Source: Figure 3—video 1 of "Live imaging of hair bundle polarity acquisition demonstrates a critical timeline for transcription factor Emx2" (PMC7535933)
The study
The authors film centrioles in hair cells of cultured embryonic mouse utricles (a balance organ of the inner ear) to follow how each cell's hair bundle gets its orientation, and test the role of the transcription factor Emx2, normally restricted to the lateral utricle.

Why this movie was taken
It shows two medial hair cells, normally Emx2-negative, made to express Emx2 in E13.5 explants: Md HC3 (Atoh1Cre; RosaEmx2/tdT; CAG:GFP-Centrin2) and Md HC4 (Gfi1Cre instead, expected to act later). They appear to be shown one after the other, HC3 first, with the clock restarting; this is inferred. Left: apical view, GFP-Centrin2 centrioles green, tdTomato in the hair cell magenta; the Emx2 cassette also carries GFP, so diffuse green is possible. Right: reconstruction, mother centriole yellow, daughter red. Axes: A anterior, M medial. Added arrows: white lateral, yellow medial. Stacks every 10 min; clock h:min. Scale bar 3 µm.

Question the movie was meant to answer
How do the two centrioles move, relative to each other and to the cell, when Emx2 is expressed in medial hair cells?

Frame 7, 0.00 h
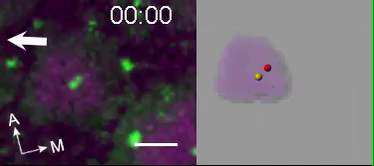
A hair cell's bundle points toward its kinocilium, the cilium that grows from the mother centriole; the daughter centriole stays nearby. In a young hair cell, the pair lies near the middle of the apical surface and then shifts to one edge, so centriole position is an early readout of bundle orientation. In other work on the utricle, medial hair cells, which lack Emx2, place the kinocilium laterally, whereas Emx2-positive lateral cells place it medially, so the bundles face each other across a line of reversal (PMC5388538). The tissue-wide planar polarity axis is shared, and Emx2 changes how a cell responds to it, with the receptor GPR156 and Gαi downstream (PMC8129141). Microtubules probably move the centrioles: in a companion recording of medial cells without added Emx2, nocodazole lets the pair fall back toward the cell centre. Forcing Emx2 on in medial cells tests whether it can redirect them, and whether timing matters.

This first cell, titled Md HC3, is tdTomato-positive, so Cre has acted, though this does not show how much Emx2 protein has accumulated. Its GFP-Centrin2 centrioles lie less than a micron apart, near the centre and slightly to the medial side. The reconstruction places the mother slightly lateral and posterior to the daughter. The cell has therefore not placed its centrioles at either edge, and one frame cannot say which way they are heading.

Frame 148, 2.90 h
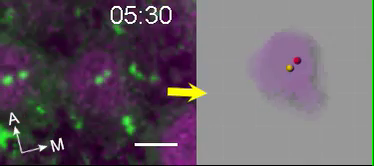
By the movie's own clock 5.5 h have passed, and the cell still holds its centrioles near the middle of its apical surface, while the daughter wanders around the mother without a settled direction. From one 10 min interval to the next it jumps between sides: posterior at 0:10, medial at 0:20, lateral at 1:20, posterior at 2:00, anterior at 3:10, lateral again at 3:40, medial by 4:00, slightly lateral at 5:20 and medial-anterior at 5:30. Their separation averages about 0.45 µm, ranging from overlap to about 1 µm. Companion recordings of medial and lateral cells without added Emx2 begin with the same sporadic wandering, so it probably reflects a loose linkage and forces not yet biased to one side, rather than an effect of Emx2.

Judged against the tdTomato outline, the mother stays within about 0.3 µm of centre throughout, although the whole cell drifts medially in the field. The pair's apparent lateral shift at 3:40 is only the daughter's brief swing, and it is gone 10 min later. The authors' lateral arrow disappears after 2:10 and a medial one appears at 5:30, but a default lateral phase in this cell is not convincing: the daughter is medial of the mother more often than lateral.

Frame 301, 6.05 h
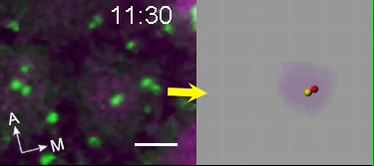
The cell now holds its centriole pair in one orientation instead of letting it wander: from 5:30 to 11:30 the daughter lies on the medial, slightly anterior side of the mother at nearly every time point. It slips almost directly anterior at 10:10 and overlaps the mother at 11:10, returning within 10–20 min each time. The lead reaches about 1.2 µm near 7:50 and is smaller, about 0.3–0.7 µm, after 10:20. A steady medial bias, opposite to a medial cell's default, suggests that Emx2 has changed how the cell reads the shared polarity axis. In companion recordings without added Emx2, the daughter settles just as firmly, but on the lateral side. Probably microtubule pulling acts more strongly on the daughter and the mother is held back by a flexible linkage, but the movie shows neither.

The mother has not relocated. Within the tdTomato outline it is about 0.2–0.5 µm medial until about 10:10 and near the centre from 10:40 to 11:30. That outline shrinks as its signal fades, not because the surface does: from about 8:00 the diffuse GFP shows a surface 6–7 µm wide, with the mother near its middle and the daughter still a couple of microns from the medial edge.

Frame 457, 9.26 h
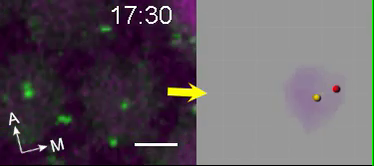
The cell keeps the medial bias of its daughter centriole but still has not moved its mother centriole to an edge. At 12:30 the two overlap almost completely. From 12:40 the daughter is again on the medial-anterior side, swinging to mainly anterior at 14:50 and back by 15:20; from 15:50 to 16:20 the pair nearly overlaps. The orientation is therefore loosely held rather than locked. Against the wide, round surface outlined by diffuse GFP, the mother stays within about half a micron of centre, usually slightly medial; the fading tdTomato outline puts it a little farther medial, up to about 0.8 µm near 17:00.

By 17:30 the reconstructed daughter leads by about 1.2 µm, roughly double the average for this interval, though a lead of about 1.1 µm also appeared at 15:20. That fits a force, probably microtubule-based, reaching the daughter first and stretching a compliant linkage, with Emx2 setting its medial direction. However, this is a single time point, and only one Centrin2 spot is clear in the cell there, so the daughter may be dim or out of plane. Even there the daughter lies well inside the GFP-labelled surface. If the pull is real, the mother should follow; since it bears the kinocilium, bundle orientation is not yet settled.

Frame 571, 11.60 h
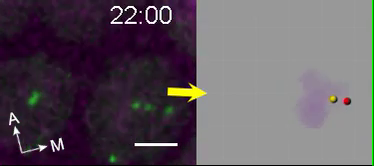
The cell keeps the medial orientation of its centriole pair, but has not carried the mother to the medial edge. The long lead at 17:30 was brief but probably real: at 17:40 and 17:50 the daughter's spot is clearly resolved about 1 µm away on the medial-anterior side, and by 18:00 the two are close again. The linkage therefore lets the daughter advance and fall back without the mother following. Afterward the daughter leads by about 0.3–1.1 µm, wobbling between anterior-medial and slightly posterior-medial. Emx2 probably keeps the pull medially biased, while the pair stays free to pivot.

The mother shifts medially in the field, but the cell moves at least as far. The diffuse GFP shows the surface as a large round disc, and within it the mother goes from slightly medial of centre to slightly lateral, a change of a few tenths of a micron that is within the error of the outline. The tdTomato volume is faint and fragmented by 22:00, so the centrioles' place beyond it in the reconstruction is not a real arrival at the edge. The third Centrin2 spot, farther medial, probably belongs to a supporting cell, since a separate pair was visible there at 21:20.

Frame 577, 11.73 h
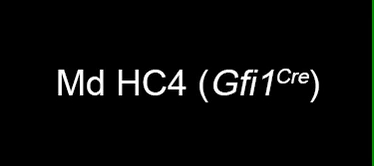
No cell is visible here; the title card ends the recording of HC3 and introduces Md HC4. HC3 was last seen at 22:00 with its daughter centriole on the medial side of the mother, and whether the mother later reached the medial edge is not shown.

The change of driver tests timing. In other work, Atoh1 starts the hair cell programme and Gfi1 comes on downstream of it, so Gfi1Cre should release Emx2 later in differentiation. HC4 may therefore have had longer to follow its default lateral programme. Late release is not necessarily too late: with this same driver, medial bundles in intact utricles end up reversed by about 180° (PMC5388538). So HC4's centrioles could begin lateral and then turn medially once enough Emx2 accumulates, which would mean that the polarity response is still open to change. If they stay lateral, Emx2 may have been too late or too low in this cell, or the recording too short. These are predictions, and the two cells may also differ in age.

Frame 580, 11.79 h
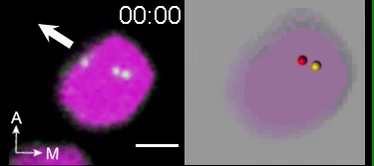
HC4 starts with its centriole pair in the interior of the apical surface but clearly off centre: the mother lies about 1.4 µm medial and half a micron anterior of the middle of the tdTomato outline, nearly halfway to the medial edge. That is not the lateral start I suggested for a later Emx2 driver; this cell may simply be young. The orientation within the pair is what stands out: the daughter lies lateral and slightly anterior to the mother, about 0.7 µm away, the reverse of HC3's later arrangement. If the daughter tends to lead, this fits a default lateral bias that Emx2 has not yet overridden, as the lateral arrow suggests, but one frame could equally catch a pair that is turning.

The cell is already strongly tdTomato-positive, so Gfi1Cre has acted before filming, though effective Emx2 protein may lag. The third Centrin2 spot, at the lateral border, is left out of the reconstruction and probably belongs to a neighbouring supporting cell.

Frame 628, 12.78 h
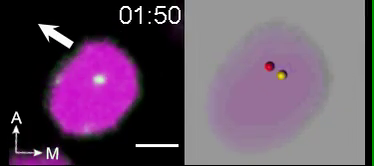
HC4 is still behaving like an unmodified medial cell: its centriole pair is moving laterally across the apical surface, while the daughter stays on the lateral, mostly anterior, side of the mother. Judged against the tdTomato outline, the pair goes from about 1 µm medial of centre to about 0.4 µm, in small steps of consistent direction. The neighbouring cell and HC4 itself also drift laterally, so only part of the movement in the field is real migration. The persistent order supports a default lateral bias over a pair caught turning. Probably lateral microtubule pulling acts before Emx2 has changed the cell's response, though this cannot separate late Emx2 from too little.

The two Centrin2 spots close from about 0.8 µm apart until they merge by 1:50, so the mother seems to catch up with its daughter. The reconstruction, however, shows them apart again then, perhaps separated in depth, so convergence is uncertain. Neither centriole has reached the lateral edge.

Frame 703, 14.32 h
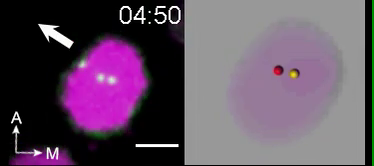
HC4 keeps its daughter centriole on the lateral side of the mother throughout these three hours, so Emx2 has not visibly reversed the pair. The two Centrin2 spots, merged at 1:50, are apart again by 2:30 and reach about 1.2 µm by 4:20, then close to about 0.8 µm by 4:50. Judged against the cell outline, the daughter makes most of that excursion, reaching about 0.7 µm lateral of centre before falling back, while the mother stays slightly medial of centre. The daughter therefore seems to respond first to a lateral pull, probably on its microtubules, through a linkage loose enough to let it advance without the mother.

Taken with the previous two hours, in which the mother moved nearly a micron laterally and closed on its daughter, this looks like stepwise migration: the mother catches up, then the daughter leads off again. Companion recordings of medial cells without added Emx2 show the same daughter-first order. For now the mother's own lateral progress has stalled within a few tenths of a micron, close to outline error, as the cell itself drifts medially. Weakening default bias or growing Emx2 opposition could explain that, but so could a pause in a normal sequence.

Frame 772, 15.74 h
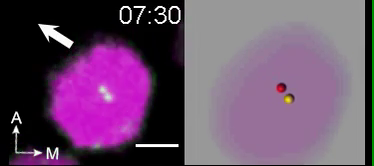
HC4 is still holding its centrioles in the interior of the apical surface, with a lateral bias that now looks looser than before. The daughter begins lateral to the mother, tips slightly posterior by 5:10 and mainly posterior by 5:20, overlaps it at 5:40, and at 6:00 lies almost directly posterior after a brief lateral-posterior return. By 6:20 it is lateral again, and from 6:50 it is lateral and anterior. That weakens my reading of a persistently held order: the daughter can lose its lateral lead and regain it within an hour, as though a flexible linkage let it pivot while a modest lateral pull, probably on its microtubules, brings it back. It never crosses to the medial side, though identity is less secure across the overlap.

The mother stays about half a micron medial of centre, so the pair as a whole makes no lasting lateral progress. The tdTomato outline broadens after 6:20, perhaps as the apical surface expands, though a changed optical plane or brighter reporter could look similar. The excursion could be early Emx2 opposition, but its quick reversal fits fluctuation equally well; no medial redirection has appeared.

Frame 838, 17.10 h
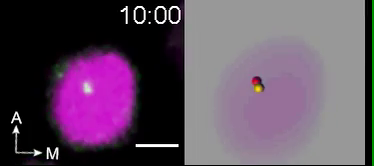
HC4 now moves its mother centriole laterally, in keeping with a medial cell's default, and at the end the daughter leaves the lateral side. First the daughter advances, opening a lead of about 1.2 µm on the lateral-anterior side by 8:10–8:20. Then the mother closes in, and the two Centrin2 spots merge by 9:30. Against the tdTomato outline, the mother goes from about half a micron medial of centre to about half a micron lateral. It moves farther in the field, but the cell drifts too, and its outline narrows.

This is a second round of daughter first, mother following. Probably lateral microtubule pulling reaches the daughter first and the linkage brings the mother along, though neither is visible.

From 9:10 the daughter lies mostly anterior rather than lateral to the mother. At 9:40 the two spots separate again with the daughter on the medial-anterior side, and it is still medial at 9:50, its first time there; by 10:00 it is anterior, close to the mother. The authors' lateral arrow is gone from 9:40. The directional phase is probably ending, perhaps as Emx2 accumulates, but a medial position lasting 20 min may be only a fluctuation, and the overlap just before it could hide a swap of identity. The pair remains well short of the lateral edge.

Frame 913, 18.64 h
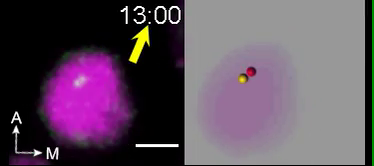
HC4 now loses its lateral order: the daughter centriole moves back and forth across the mother and comes increasingly to its medial and anterior side, but the mother itself has not turned back. The two are close together from 10:00 to 11:20, with the daughter slightly medial at 10:10–10:20 and slightly lateral at 10:40–11:00. It then passes anterior to the mother at 11:20 and lies about 0.6 µm medial at 11:30 and 0.5 µm medial at 12:00. After turning anterior at 12:20 and overlapping the mother at 12:30, it is medial at 12:50 and medial-anterior at 13:00, roughly the side HC3 held for hours.

Against the tdTomato outline, the mother stays about 0.5–0.8 µm lateral of centre, so this is a pivot of the pair rather than migration. Emx2 has probably begun to redirect the pull, with the daughter responding first, and the delay would fit the later Gfi1Cre driver. The authors' medial arrow, which appears at 11:30, agrees, although it points more anteriorly than medially. The overlaps leave identity open to a swap, and the pivoting resembles the unsettled wandering of a young cell as much as a firm reversal.

The extra Centrin2 spot at the medial border probably belongs to a supporting cell, as the reconstruction omits it.

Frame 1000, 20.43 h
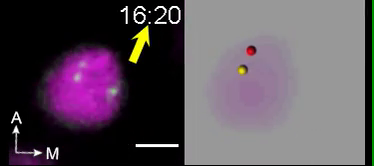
HC4 now holds the new order: its daughter centriole stays medial and anterior to the mother for more than three hours, much longer than the earlier flips. The two Centrin2 spots are mostly well separated. The mother's spot is the brighter one whenever they are resolved, as it was in the lateral phase, so a swap of identity during the earlier overlaps is unlikely. Emx2 has probably changed the direction of pull on the daughter, late as Gfi1Cre would predict.

The pair still pivots loosely. The daughter leads by about 0.5 µm at 13:00 and 1 µm at 14:40, swings almost directly anterior at 15:10, turns medial by 15:40, and ends mostly anterior, about 1 µm ahead. This fits a compliant linkage. On average it points about as much anterior as medial, so the pair has turned by roughly 110° from its lateral phase rather than a full half-turn.

The mother has not clearly followed: it approaches the midline of the tdTomato outline near 13:40, but ends about half a micron lateral, within its usual fluctuation. HC4 has therefore reoriented its pair without relocating the kinocilium-bearing centriole.

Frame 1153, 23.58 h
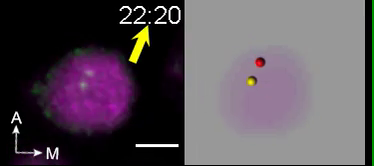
HC4 keeps its daughter centriole anterior to the mother, with only a weak medial bias, and does not carry the mother toward the medial edge. The order I called new is less firmly held than I thought: the daughter swings to the lateral-anterior side from 16:40 to 17:00 and again from 17:50 to 18:20. It is medial-anterior by 18:40, and still so at 20:50, 21:10 and 22:20.

The two centrioles lie only about 0.4–0.6 µm apart for most of 19:00 to 21:20, then separate to about 1 µm. The mother's spot remains the brighter one whenever they are resolved, so these are real swings rather than swaps.

Measured against the tdTomato outline, the mother lies near the midline around 17:00 and then mostly 0.4–0.9 µm lateral of centre, with no medial advance. Emx2 has probably removed the lateral pull and left a mainly anterior one with a slight medial component, acting mostly on the daughter through a compliant linkage. Thus even after the delay expected with Gfi1Cre the pair's response remains adjustable, but this cell does not show whether its kinocilium, and so its bundle, would eventually reverse.

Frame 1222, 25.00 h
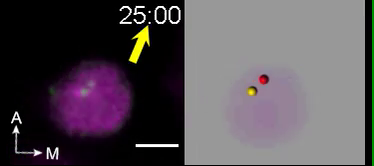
HC4 keeps its daughter centriole on the anterior side of the mother, but lets it pivot between medial and lateral. The daughter starts medial-anterior, is almost directly anterior from 22:40 to 23:30, and lies lateral-anterior from 23:40 to 24:10. It then swings back, ending medial-anterior at 25:00. The two Centrin2 spots stay separate; the daughter's is faint at 24:00 but distinct shortly before, so this is probably a real swing rather than an identity swap. It also repeats the lateral excursions near 17:00 and 18:00 and their recovery. Over this interval the daughter shows no net mediolateral bias: it points anteriorly. The pull that probably follows Emx2 expression therefore looks too weak, or too nearly balanced by the default, to hold the daughter medially, while an anterior position is kept throughout.

Their separation goes from about 1 µm to about 0.8 µm, but the mother is not advancing: it varies from about 0.2 to 0.8 µm lateral of the centre of the tdTomato outline. By 25:00 HC4 still has not moved the kinocilium-bearing centriole to the medial edge. Its pair responds as if Emx2 has altered the lateral bias, but without a visible commitment to a reversed bundle.

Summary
A hair cell's bundle orientation follows its mother centriole, which bears the kinocilium. Other work shows that Emx2 changes how the cell responds to a shared polarity axis (PMC8129141), and microtubules probably supply the force.

In the first cell, HC3 (Atoh1Cre), the daughter centriole wandered around the mother near mid-surface for about 5 h. From 5:30 to 22:00 it stayed almost always medial of the mother, sometimes overlapping it or nearly anterior, while the mother remained near the middle of the surface.

HC4 (Gfi1Cre) first behaved like an unmodified medial cell. Its daughter lay lateral, apart from posterior swings and overlap at 5:20–6:00, and by 9:30 its mother had moved in two bouts from about 1.4 µm medial to half a micron lateral of centre. The daughter first reached the medial side at 9:40, flipped back and forth, and held a medial-anterior position from 12:50 to 16:30. It then stayed anterior to 25:00, with lateral swings near 17:00, 18:00 and 24:00. Neither mother reached an edge.

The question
Partly answered. Relative to each other, the centrioles pivot and change spacing. The daughter leaves the lateral side expected of a medial cell: early in HC3 (medial from 5:30, still so at 22:00), late in HC4 (lateral at 1:50, medial-anterior at 13:00 and 25:00). HC4's pair turns from mainly lateral to mainly anterior, roughly a quarter turn, not a full reversal. Relative to the cell, HC3's mother shows no shift beyond outline error; HC4's moves laterally by 9:30, then shows no clear return. In companion recordings of two medial cells without added Emx2, the daughter also wanders first but then stays lateral almost throughout, and the mother remains well inside the surface. So the lost lateral order is probably Emx2's effect, while a mother short of the edge is not by itself a sign of failure. The later switch fits later Emx2 action, but there is one cell per driver and no measure of Emx2 protein. Final bundle orientation is not shown; in intact utricles the Gfi1Cre driver does reverse medial bundles (PMC5388538).

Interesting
1. The daughter usually makes the larger excursions, and in HC4 the mother twice closed on it (by 1:50, and 8:20–9:30). This could mean force reaches the daughter first through a flexible linkage. In a companion recording without added Emx2, nocodazole made the pair fall back toward the cell centre, the daughter most of all, and it moved out again after washout, so microtubules probably hold the daughter out. Confidence is moderate; whether the daughter pulls the mother is untested. Test: ablate either centriole by laser during migration.

2. HC4's daughter moved from lateral to anterior with only a weak medial component, whereas HC3's pointed mainly medially. Emx2 arriving late may cancel the lateral pull without fully replacing it, or the local polarity axis may differ between the cells. Confidence is low. Test: compare angles in many cells, with and without Emx2, against local Vangl2 orientation.

3. HC4's daughter swung laterally near 17:00, 18:00 and 24:00 and returned each time, suggesting competing or weak pulls rather than a locked state. The mother's spot stayed the brighter one in nearly every resolved frame, which argues against identity swaps. Confidence is moderate for the swings, low for the cause. Test: vary Emx2 dose, or remove GPR156, and measure swing frequency over longer recordings.

